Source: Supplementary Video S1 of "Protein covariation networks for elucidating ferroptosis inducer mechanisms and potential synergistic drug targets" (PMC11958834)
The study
The authors take a small molecule, AX-53802, picked from a screen of more than 50,000 compounds on renal cancer cell lines, and use imaging of cultured human cells to find out what it does to cells and through which proteins it acts.

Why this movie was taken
It is part of the first description of how cells respond to the compound over many hours; a separate movie shows untreated control cells. The cells are HEK293 according to the surrounding text (the movie's own legend does not name the line), treated with AX-53802 (concentration not stated for this movie). Red is MT-1, a mitochondrial membrane potential probe loaded beforehand. Green is SYTOX Green, present in the medium, a nucleic acid dye that enters cells whose plasma membrane is no longer intact. Grey is transmitted light. Single panel. The printed clock (h:min) runs from 0:00 to 18:00 over 73 frames, so about 15 min per frame. No scale bar is visible or stated.

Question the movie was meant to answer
Do cell shape, mitochondrial signal and membrane integrity change after the compound is added, and if so when, how, and how uniformly from cell to cell?

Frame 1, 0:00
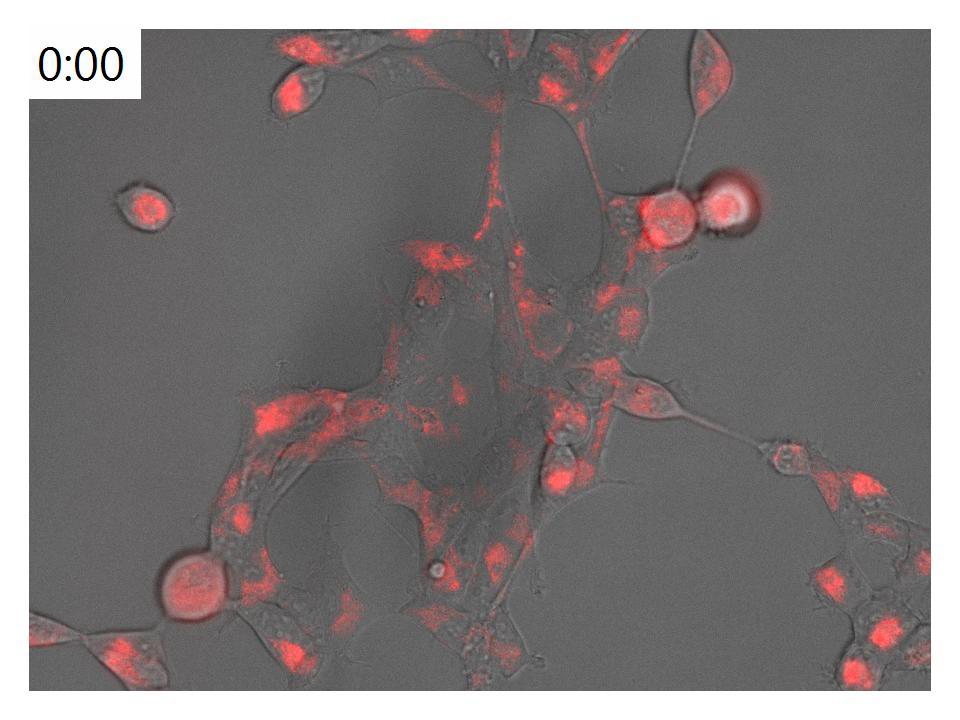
These human epithelial-like cells, probably HEK293, are alive, attached and energised at the start, so the compound will act on a healthy baseline. Normally, the respiratory chain pumps protons out of the mitochondrial matrix, and the resulting voltage draws in the cationic probe MT-1. Ion pumps, using the ATP made from that gradient, hold cell volume steady, while an intact plasma membrane keeps SYTOX Green away from the nucleic acids inside. Adhesions and the cytoskeleton keep the cells flat. The experiment asks which of these fails first under AX-53802, and whether cells fail together or one by one.

Now most cells are spread thin and joined into cords, with fine processes bridging gaps to neighbours. MT-1 marks mitochondria packed beside the nuclei and strung along the processes, leaving some nuclei as dark ovals, as expected for polarised organelles. Its brightness varies between cells, which may reflect uneven loading or cell thickness as much as potential. No cell shows SYTOX signal, so no membrane has detectably lost its barrier. A few cells are spherical yet keep MT-1 and exclude SYTOX; they are probably in mitosis or loosely attached, though early injury cannot be excluded from one frame.

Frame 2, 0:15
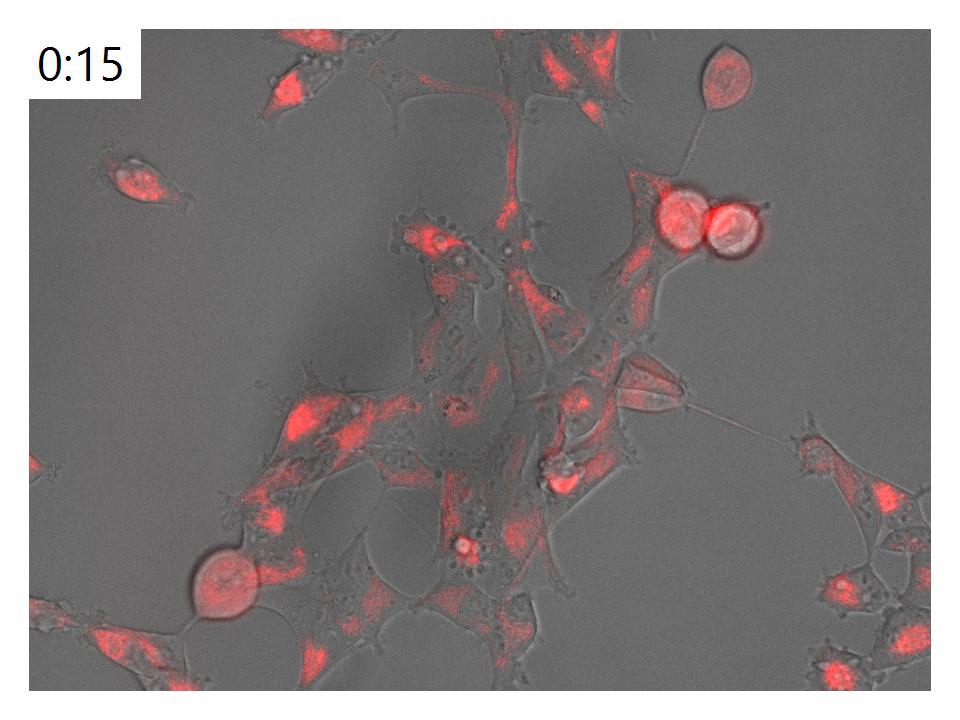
Within 15 minutes the cells have become restless at their surfaces while their energy supply and membrane barrier hold. Smooth margins have turned ragged, with short protrusions and small rounded bulges that look like blebs, clearest around a cell at the upper end of the central cord and on the cells to the lower right. Blebs form where cytoplasmic pressure pushes membrane off a weakened or contracting actin cortex. Untreated cells in the control movie show similar fringed, blebbing edges during their first 45 minutes, so settling after handling or warming is enough to explain this, and nothing here can yet be credited to the compound.

The response is uneven. A tethered cell at the upper right has swung outward and become rounder, whereas the isolated cell has lengthened and moved, showing that its motility machinery works. MT-1 remains concentrated in mitochondria-rich regions without general loss, and SYTOX is still excluded, so these shape changes do not require mitochondrial collapse or membrane rupture.

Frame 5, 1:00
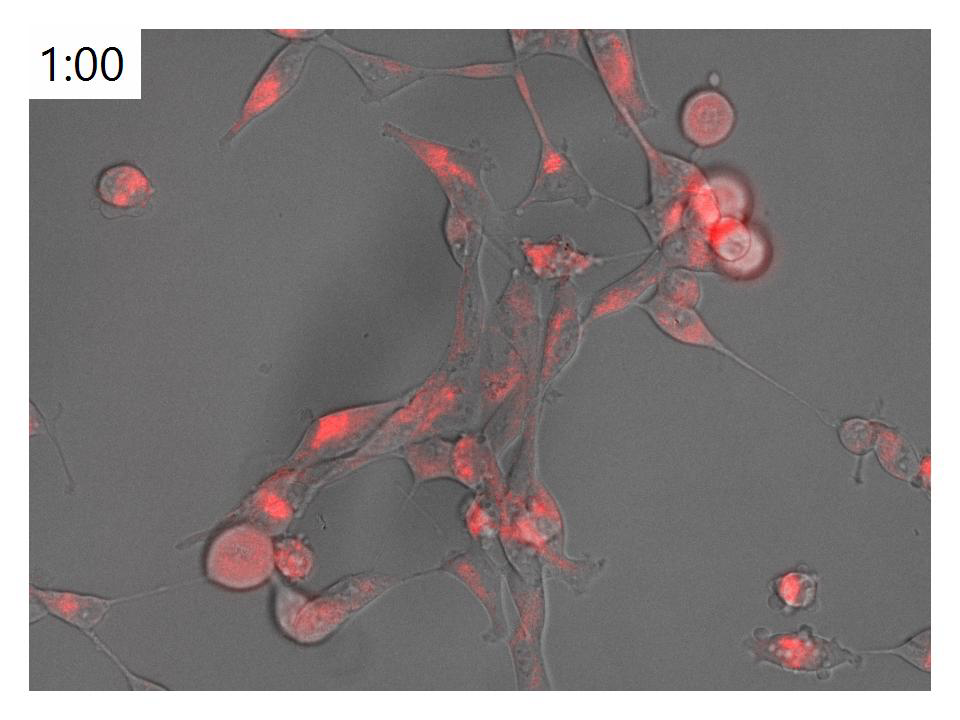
The cells are pulling themselves inward by contraction, while their mitochondria stay polarised and their membranes stay sealed. The broad, thin cells of the central cord have drawn into narrow spindles, opening gaps between them and leaving thin strands to neighbours. One spread triangular cell has shrunk progressively into a compact, blebbed body held by such strands. Actomyosin tension outpulling substrate adhesions would explain this; weakened adhesions would look the same. Recovery from handling would not, because untreated control cells spread flatter over the same hour.

Blebbing comes and goes, and untreated cells bleb too, so it does not mark commitment to death. The blebbing cell atop the central cord has smoothed and stretched into a spindle with a broad tip, whereas the isolated cell has blebbed and rounded up, so its earlier lengthening was transient. To the lower right, a cell has separated from its group and rounded with blebs. All of these cells keep MT-1 and exclude SYTOX. Compact cells look brighter probably because their mitochondria are crowded into thicker cytoplasm, not because potential has risen.

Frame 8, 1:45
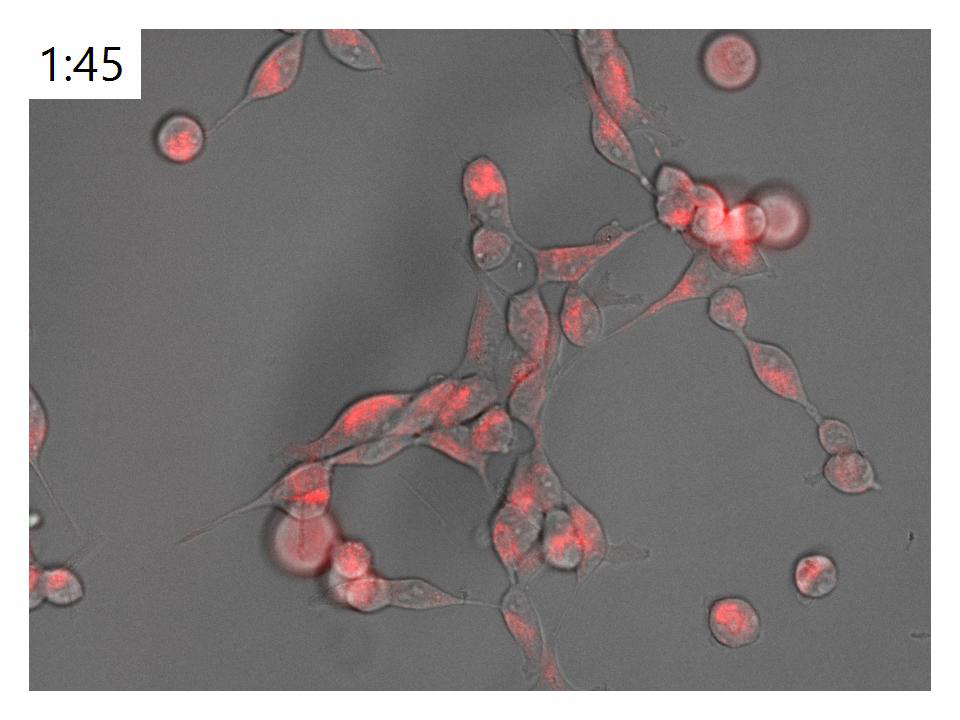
The cells are rounding up across the population and pulling their network apart, but they do so with charged mitochondria and sealed membranes. Flat spindles in the central cord have become short, thick bodies with sharp boundaries, and the chain to the right now resembles beads on thin strands. Cortical tension that exceeds anchorage would produce this; a direct loss of adhesion would look similar. Untreated control cells are still broadly spread and joined at this time, so the rounding is probably a response to the compound and not to handling.

Blebbing is probably a transitional phase. The isolated cell and both lower-right cells have lost their blebs and settled as smooth spheres; probably the actin cortex re-formed beneath them. The response is still partly reversible: the compact, blebbed cell below the top of the cord appears to have stretched back into a spindle anchored to the neighbouring cluster. MT-1 remains in the rounded cells and no SYTOX entry is evident, so rounding precedes any detectable mitochondrial or membrane failure.

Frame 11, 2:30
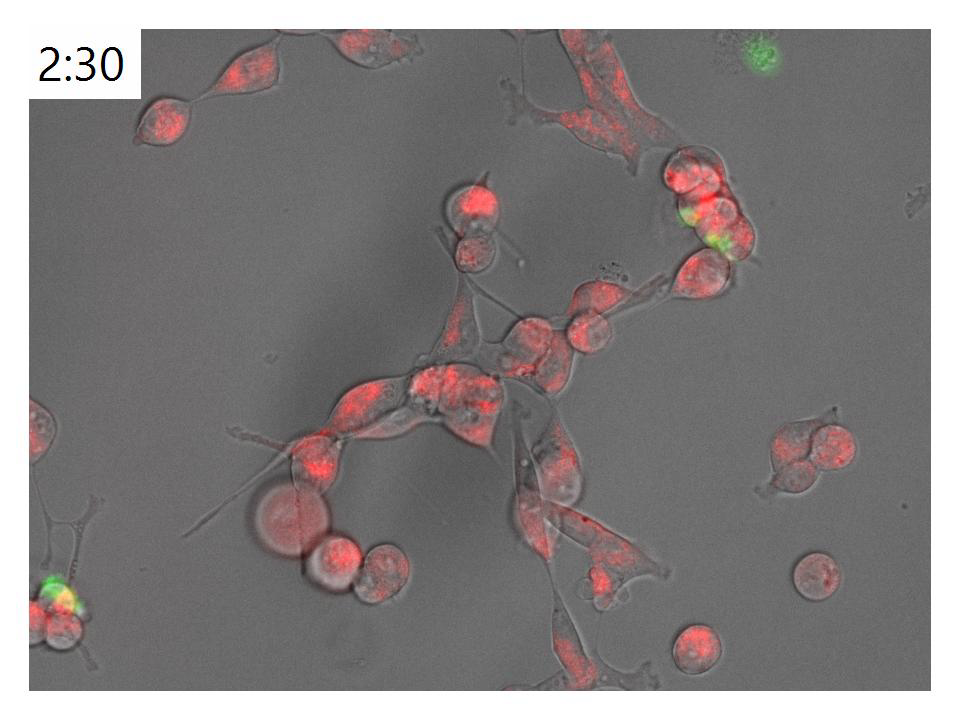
The first cells have lost their membrane barrier, and they fail singly and abruptly while neighbours stay sealed. SYTOX first lights part of the small cluster at the lower-left edge by 2:00. By 2:15, the smooth sphere beside the upper-right cluster has given way to a faint, granular remnant without evident MT-1, and by 2:30 SYTOX patches lie along that cluster. A separate SYTOX-positive, MT-1-free remnant lies near where another sphere had been; whether it came from that cell is uncertain. Such collapse within one frame suggests lytic rupture exposing nucleic acids, though the mechanism and any preceding mitochondrial collapse are unresolved.

Most cells still hold MT-1, so potential has not failed population-wide. Rounding is not a one-way path: the chain to the right broke and clumped, yet its cells now extend small protrusions, and cells at the top have respread with ruffled tips. Contractile and adhesive machinery therefore still works in the survivors.

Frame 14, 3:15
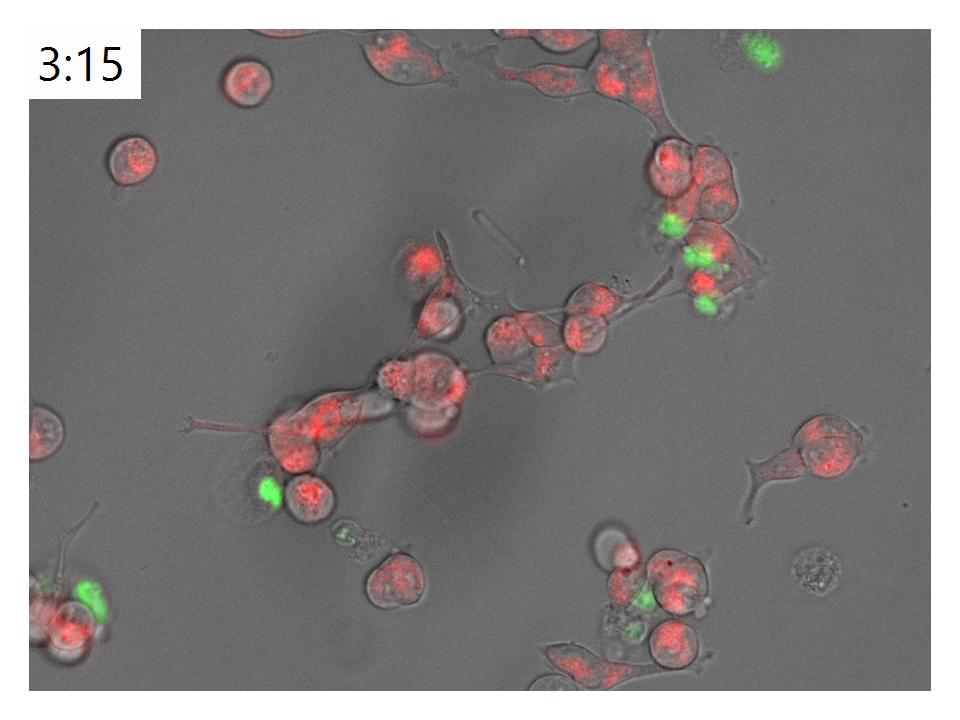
The cells are now dying by swelling and bursting, and several go within a single hour. Between 2:45 and 3:00 three collapse: the large, already swollen sphere below the central cord, a pale sphere in the branch below the cord, and one of the smooth lower-right spheres. A smaller sphere beside the large one follows by 3:15. The large cell's SYTOX-stained material, probably the nucleus, condenses and brightens. Water entry behind failing ion control would explain this; a leak or pore is possible but unproven.

Mitochondrial behaviour differs between cells. The lower-right sphere lost nearly half its MT-1 in the hour before it became a granular remnant, still without evident SYTOX, so dimming can come first and SYTOX undercounts deaths. Its loss of blebs was not recovery. In the branch, by contrast, another cell has held a clear balloon lacking MT-1 since 2:45, with its mitochondria crowded to one side and brightly labelled, as if membrane had lifted off the cortex.

The branch snapped from the cord and recoiled into the lower group, and the upper-left pair separated and rounded. Yet a cell in the right-hand group extended a process, so the response remains uneven.

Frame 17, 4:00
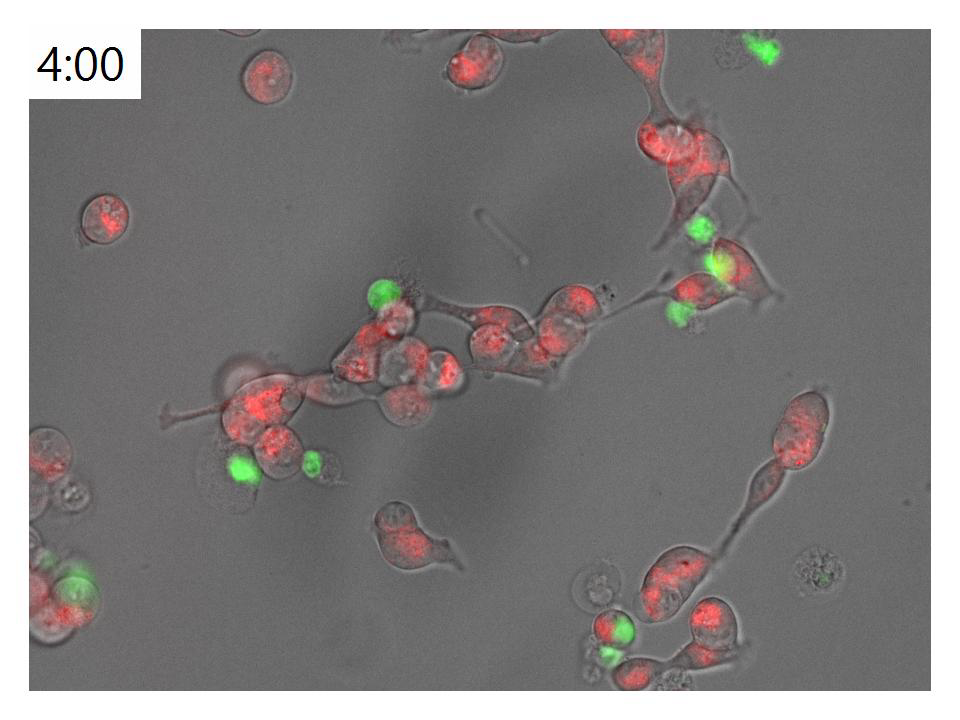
The cells keep bursting, while survivors re-extend and reconnect, so exposure is not forcing a single synchronous outcome. On the cord's upper arm, a rounded cell bright with MT-1 at 3:15 had become an MT-1-free granular remnant with a SYTOX-filled, probably nuclear, body by 3:30. The ballooned cell that recoiled with the branch into the lower group still held bright MT-1 at 3:30 and became a pale ghost by 3:45. Its balloon had lasted at least 45 minutes, so ballooning can be a prolonged state that ends in rupture, here without detectable mitochondrial failure first.

A different cell, at the left end of the cord, has developed a small, sharply bounded clear compartment inside its outline since about 3:15. It retains MT-1 and excludes SYTOX, so this may be a vacuole and not a surface balloon.

SYTOX accumulates slowly in some remnants, and the lower-right one that collapsed at 3:00 now shows a faint speck: the dye can lag death, perhaps because little accessible nucleic acid remains. Meanwhile, the right-hand pair lengthened and sent its process to the group below, which needs working cytoskeleton and adhesion. The spread cell at the upper edge instead rounded up.

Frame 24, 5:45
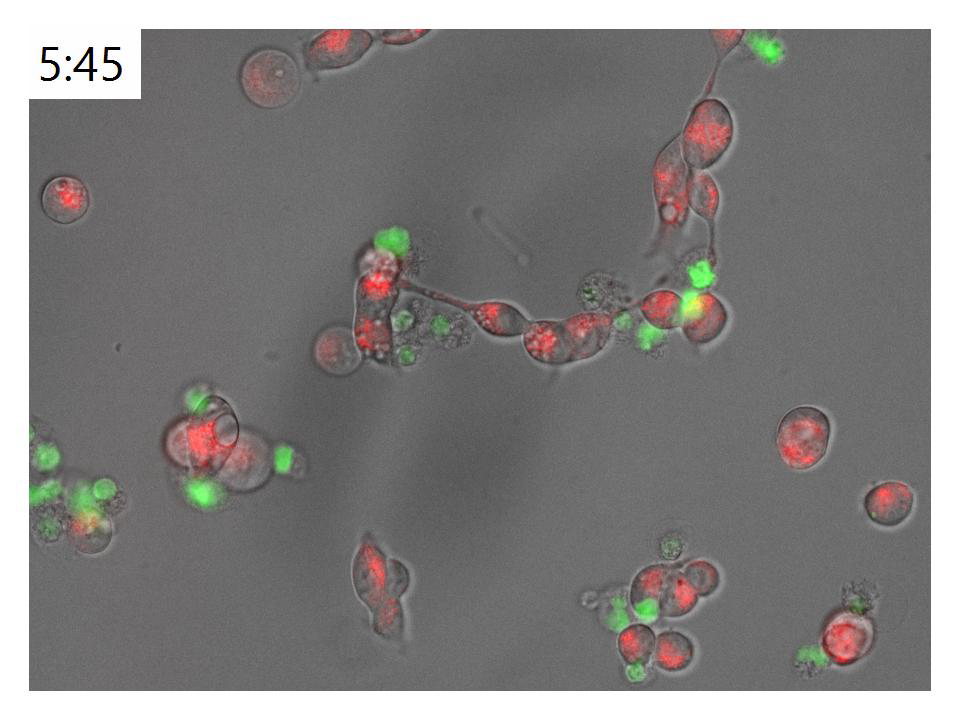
Swelling and mitochondrial dimming now clearly come before some ruptures. The isolated sphere at the upper left has widened by about a fifth since 3:15 while its total MT-1 signal has roughly halved, and it still excludes SYTOX. Untreated cells lose little signal over this interval, so bleaching is too small an explanation, and spreading mitochondria through a larger volume would not lower the total; falling potential is likely, though focus may contribute. At the right end of the central cord, a cell dimmed similarly by 5:15, then became a granular ghost by 5:30 with only faint SYTOX. Ion pumping outpaced by leak would explain the slow swelling.

Other cells fail differently. Three spheres below the cord burst in succession between 4:15 and 5:00, the last with MT-1 still bright one frame earlier. Several cells at the left edge also collapsed. Cord cells nearby have instead turned foamy with small bright vacuoles since about 4:15, and keep MT-1. The left-end cell's clear compartment has enlarged while it survives.

Survivors keep detaching: the link from the left cluster to the cord thinned and broke by 5:45, and the right-hand chain came apart. Yet the pair below the cord rounded, then re-elongated, so its cytoskeleton still works.

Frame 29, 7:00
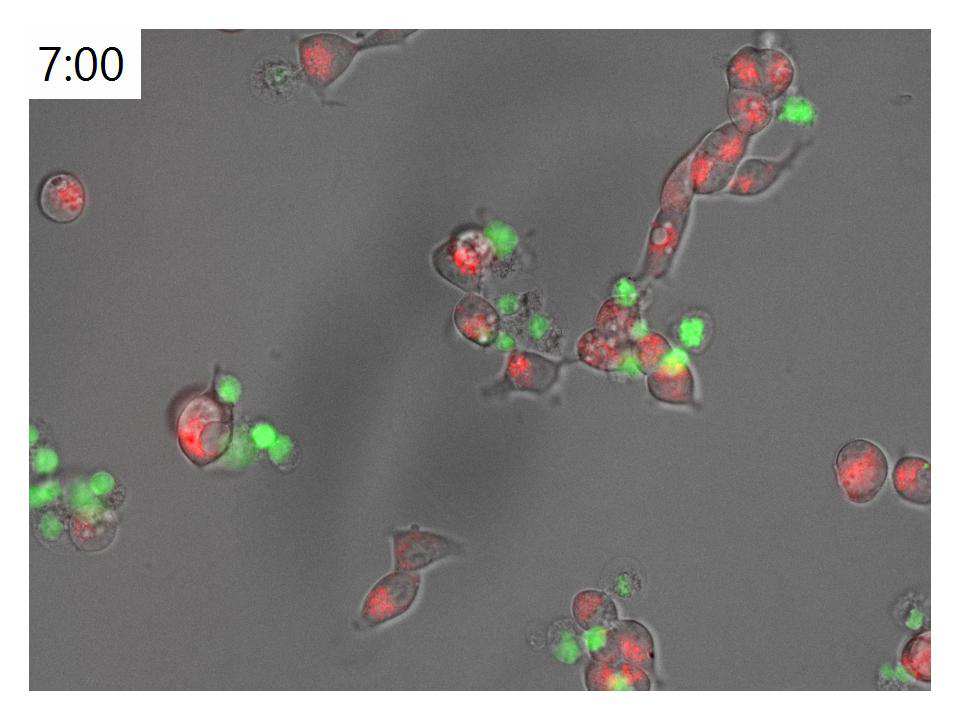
The swollen, MT-1-dim cells have now burst, so this state looks like a late step before rupture. The pale sphere that had linked the left cluster to the cord gave way by 6:00. By 6:15 so had the inflated sphere near the upper edge and the pale cell in the left cluster, which left a granular, SYTOX-stained remnant beside the cell with the clear compartment. The upper ghost stained only faintly with SYTOX, and the cord ghost from 5:30 brightened over the next hour, so the dye lags rupture. No clear new rupture followed through 7:00.

The cell with the compartment still retains MT-1, excludes SYTOX and has put out a process. Its compartment, larger than at 4:15, lies inside the cell outline, favouring a vacuole over a surface balloon and showing that such enlargement does not lead quickly to death.

Survivors keep remodelling: the pair below the cord spread flat, then pulled partly apart, while a right-hand cell stretched into a spindle by 6:30 and rounded again. Such cycles require working actomyosin and adhesions, so anchorage seems unstable rather than lost.

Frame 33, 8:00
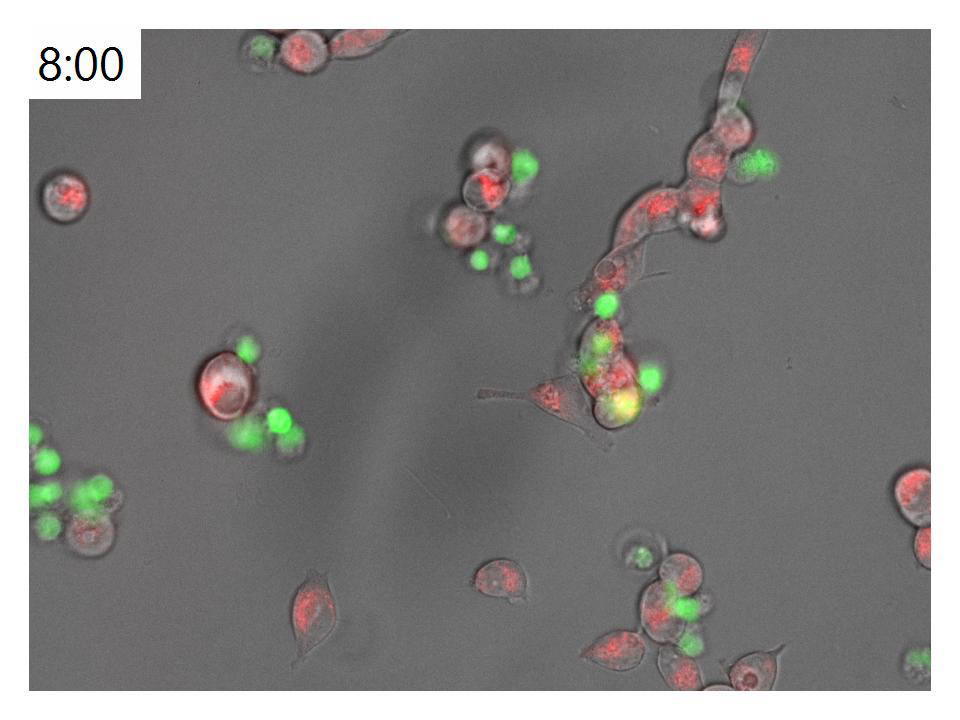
Deaths have paused: I see no clear new rupture between 7:00 and 8:00. The survivors instead pull apart and remain vacuolated. Clear, sharply bounded compartments, some next to displaced MT-1-labelled mitochondria, are prominent in several sealed cells. A cell in the right-hand chain holds one large and some smaller compartments, while a neighbour at the chain's base, foamy since about 4:15, shows many. Both have kept MT-1 for hours, so vacuolation is a stable state and not a quick prelude to death. Swollen endosomes, lysosomes or macropinosomes could produce this, but no marker identifies them. The long-lived cell fits this pattern; it retracted its processes and rounded again by 8:00.

Cell links are failing under tension. The isolated pair stretched into a thin bridge by 7:30, then separated by 7:45. The spread cell below the cord lost its tether to the left cluster, which drew away, while that cell extended a broad process. A side cell on the right-hand chain rounded, then blebbed, so motility and contraction continue.

The overlap of SYTOX and MT-1 at the chain's base is probably an attached remnant lying over a living cell, although early leakage cannot be excluded.

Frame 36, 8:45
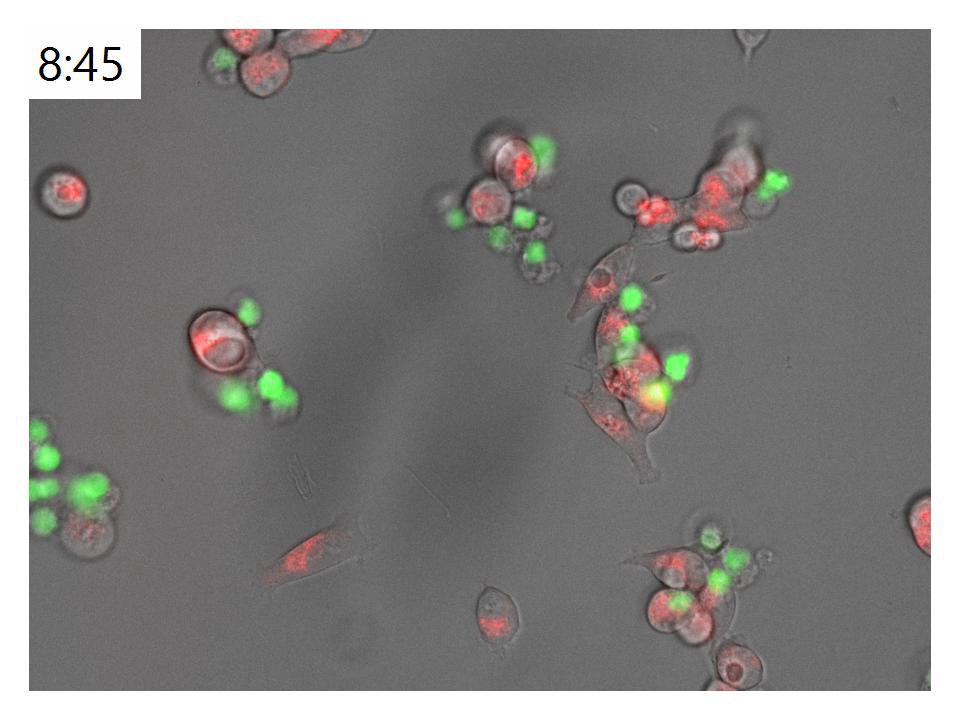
The survivors keep remodelling and tearing apart, with no clear new rupture through 8:45. The right-hand chain's upper link thinned to a strand by 8:30 and had parted by 8:45, and the cells below drew into a compact cluster, consistent with actomyosin tension outlasting a weak junction.

In that chain, a cell put out a clear, spherical balloon by 8:15. Its mitochondria crowded at the base, still labelled with MT-1. The balloon lies outside the cell body, so surface ballooning and internal vacuoles appear to coexist. Local detachment of membrane from cortex would explain it, as water enters without organelles following. The vacuolated cord cell and the long-lived ballooned cell both still retain MT-1 and exclude SYTOX.

The lone spread cell rounded by 8:15 and was flat and elongated again by 8:45; the cell beside the chain's base withdrew one process and extended another. The SYTOX patch at that base has not spread through its MT-1-positive neighbour, favouring an overlying remnant over leakage.

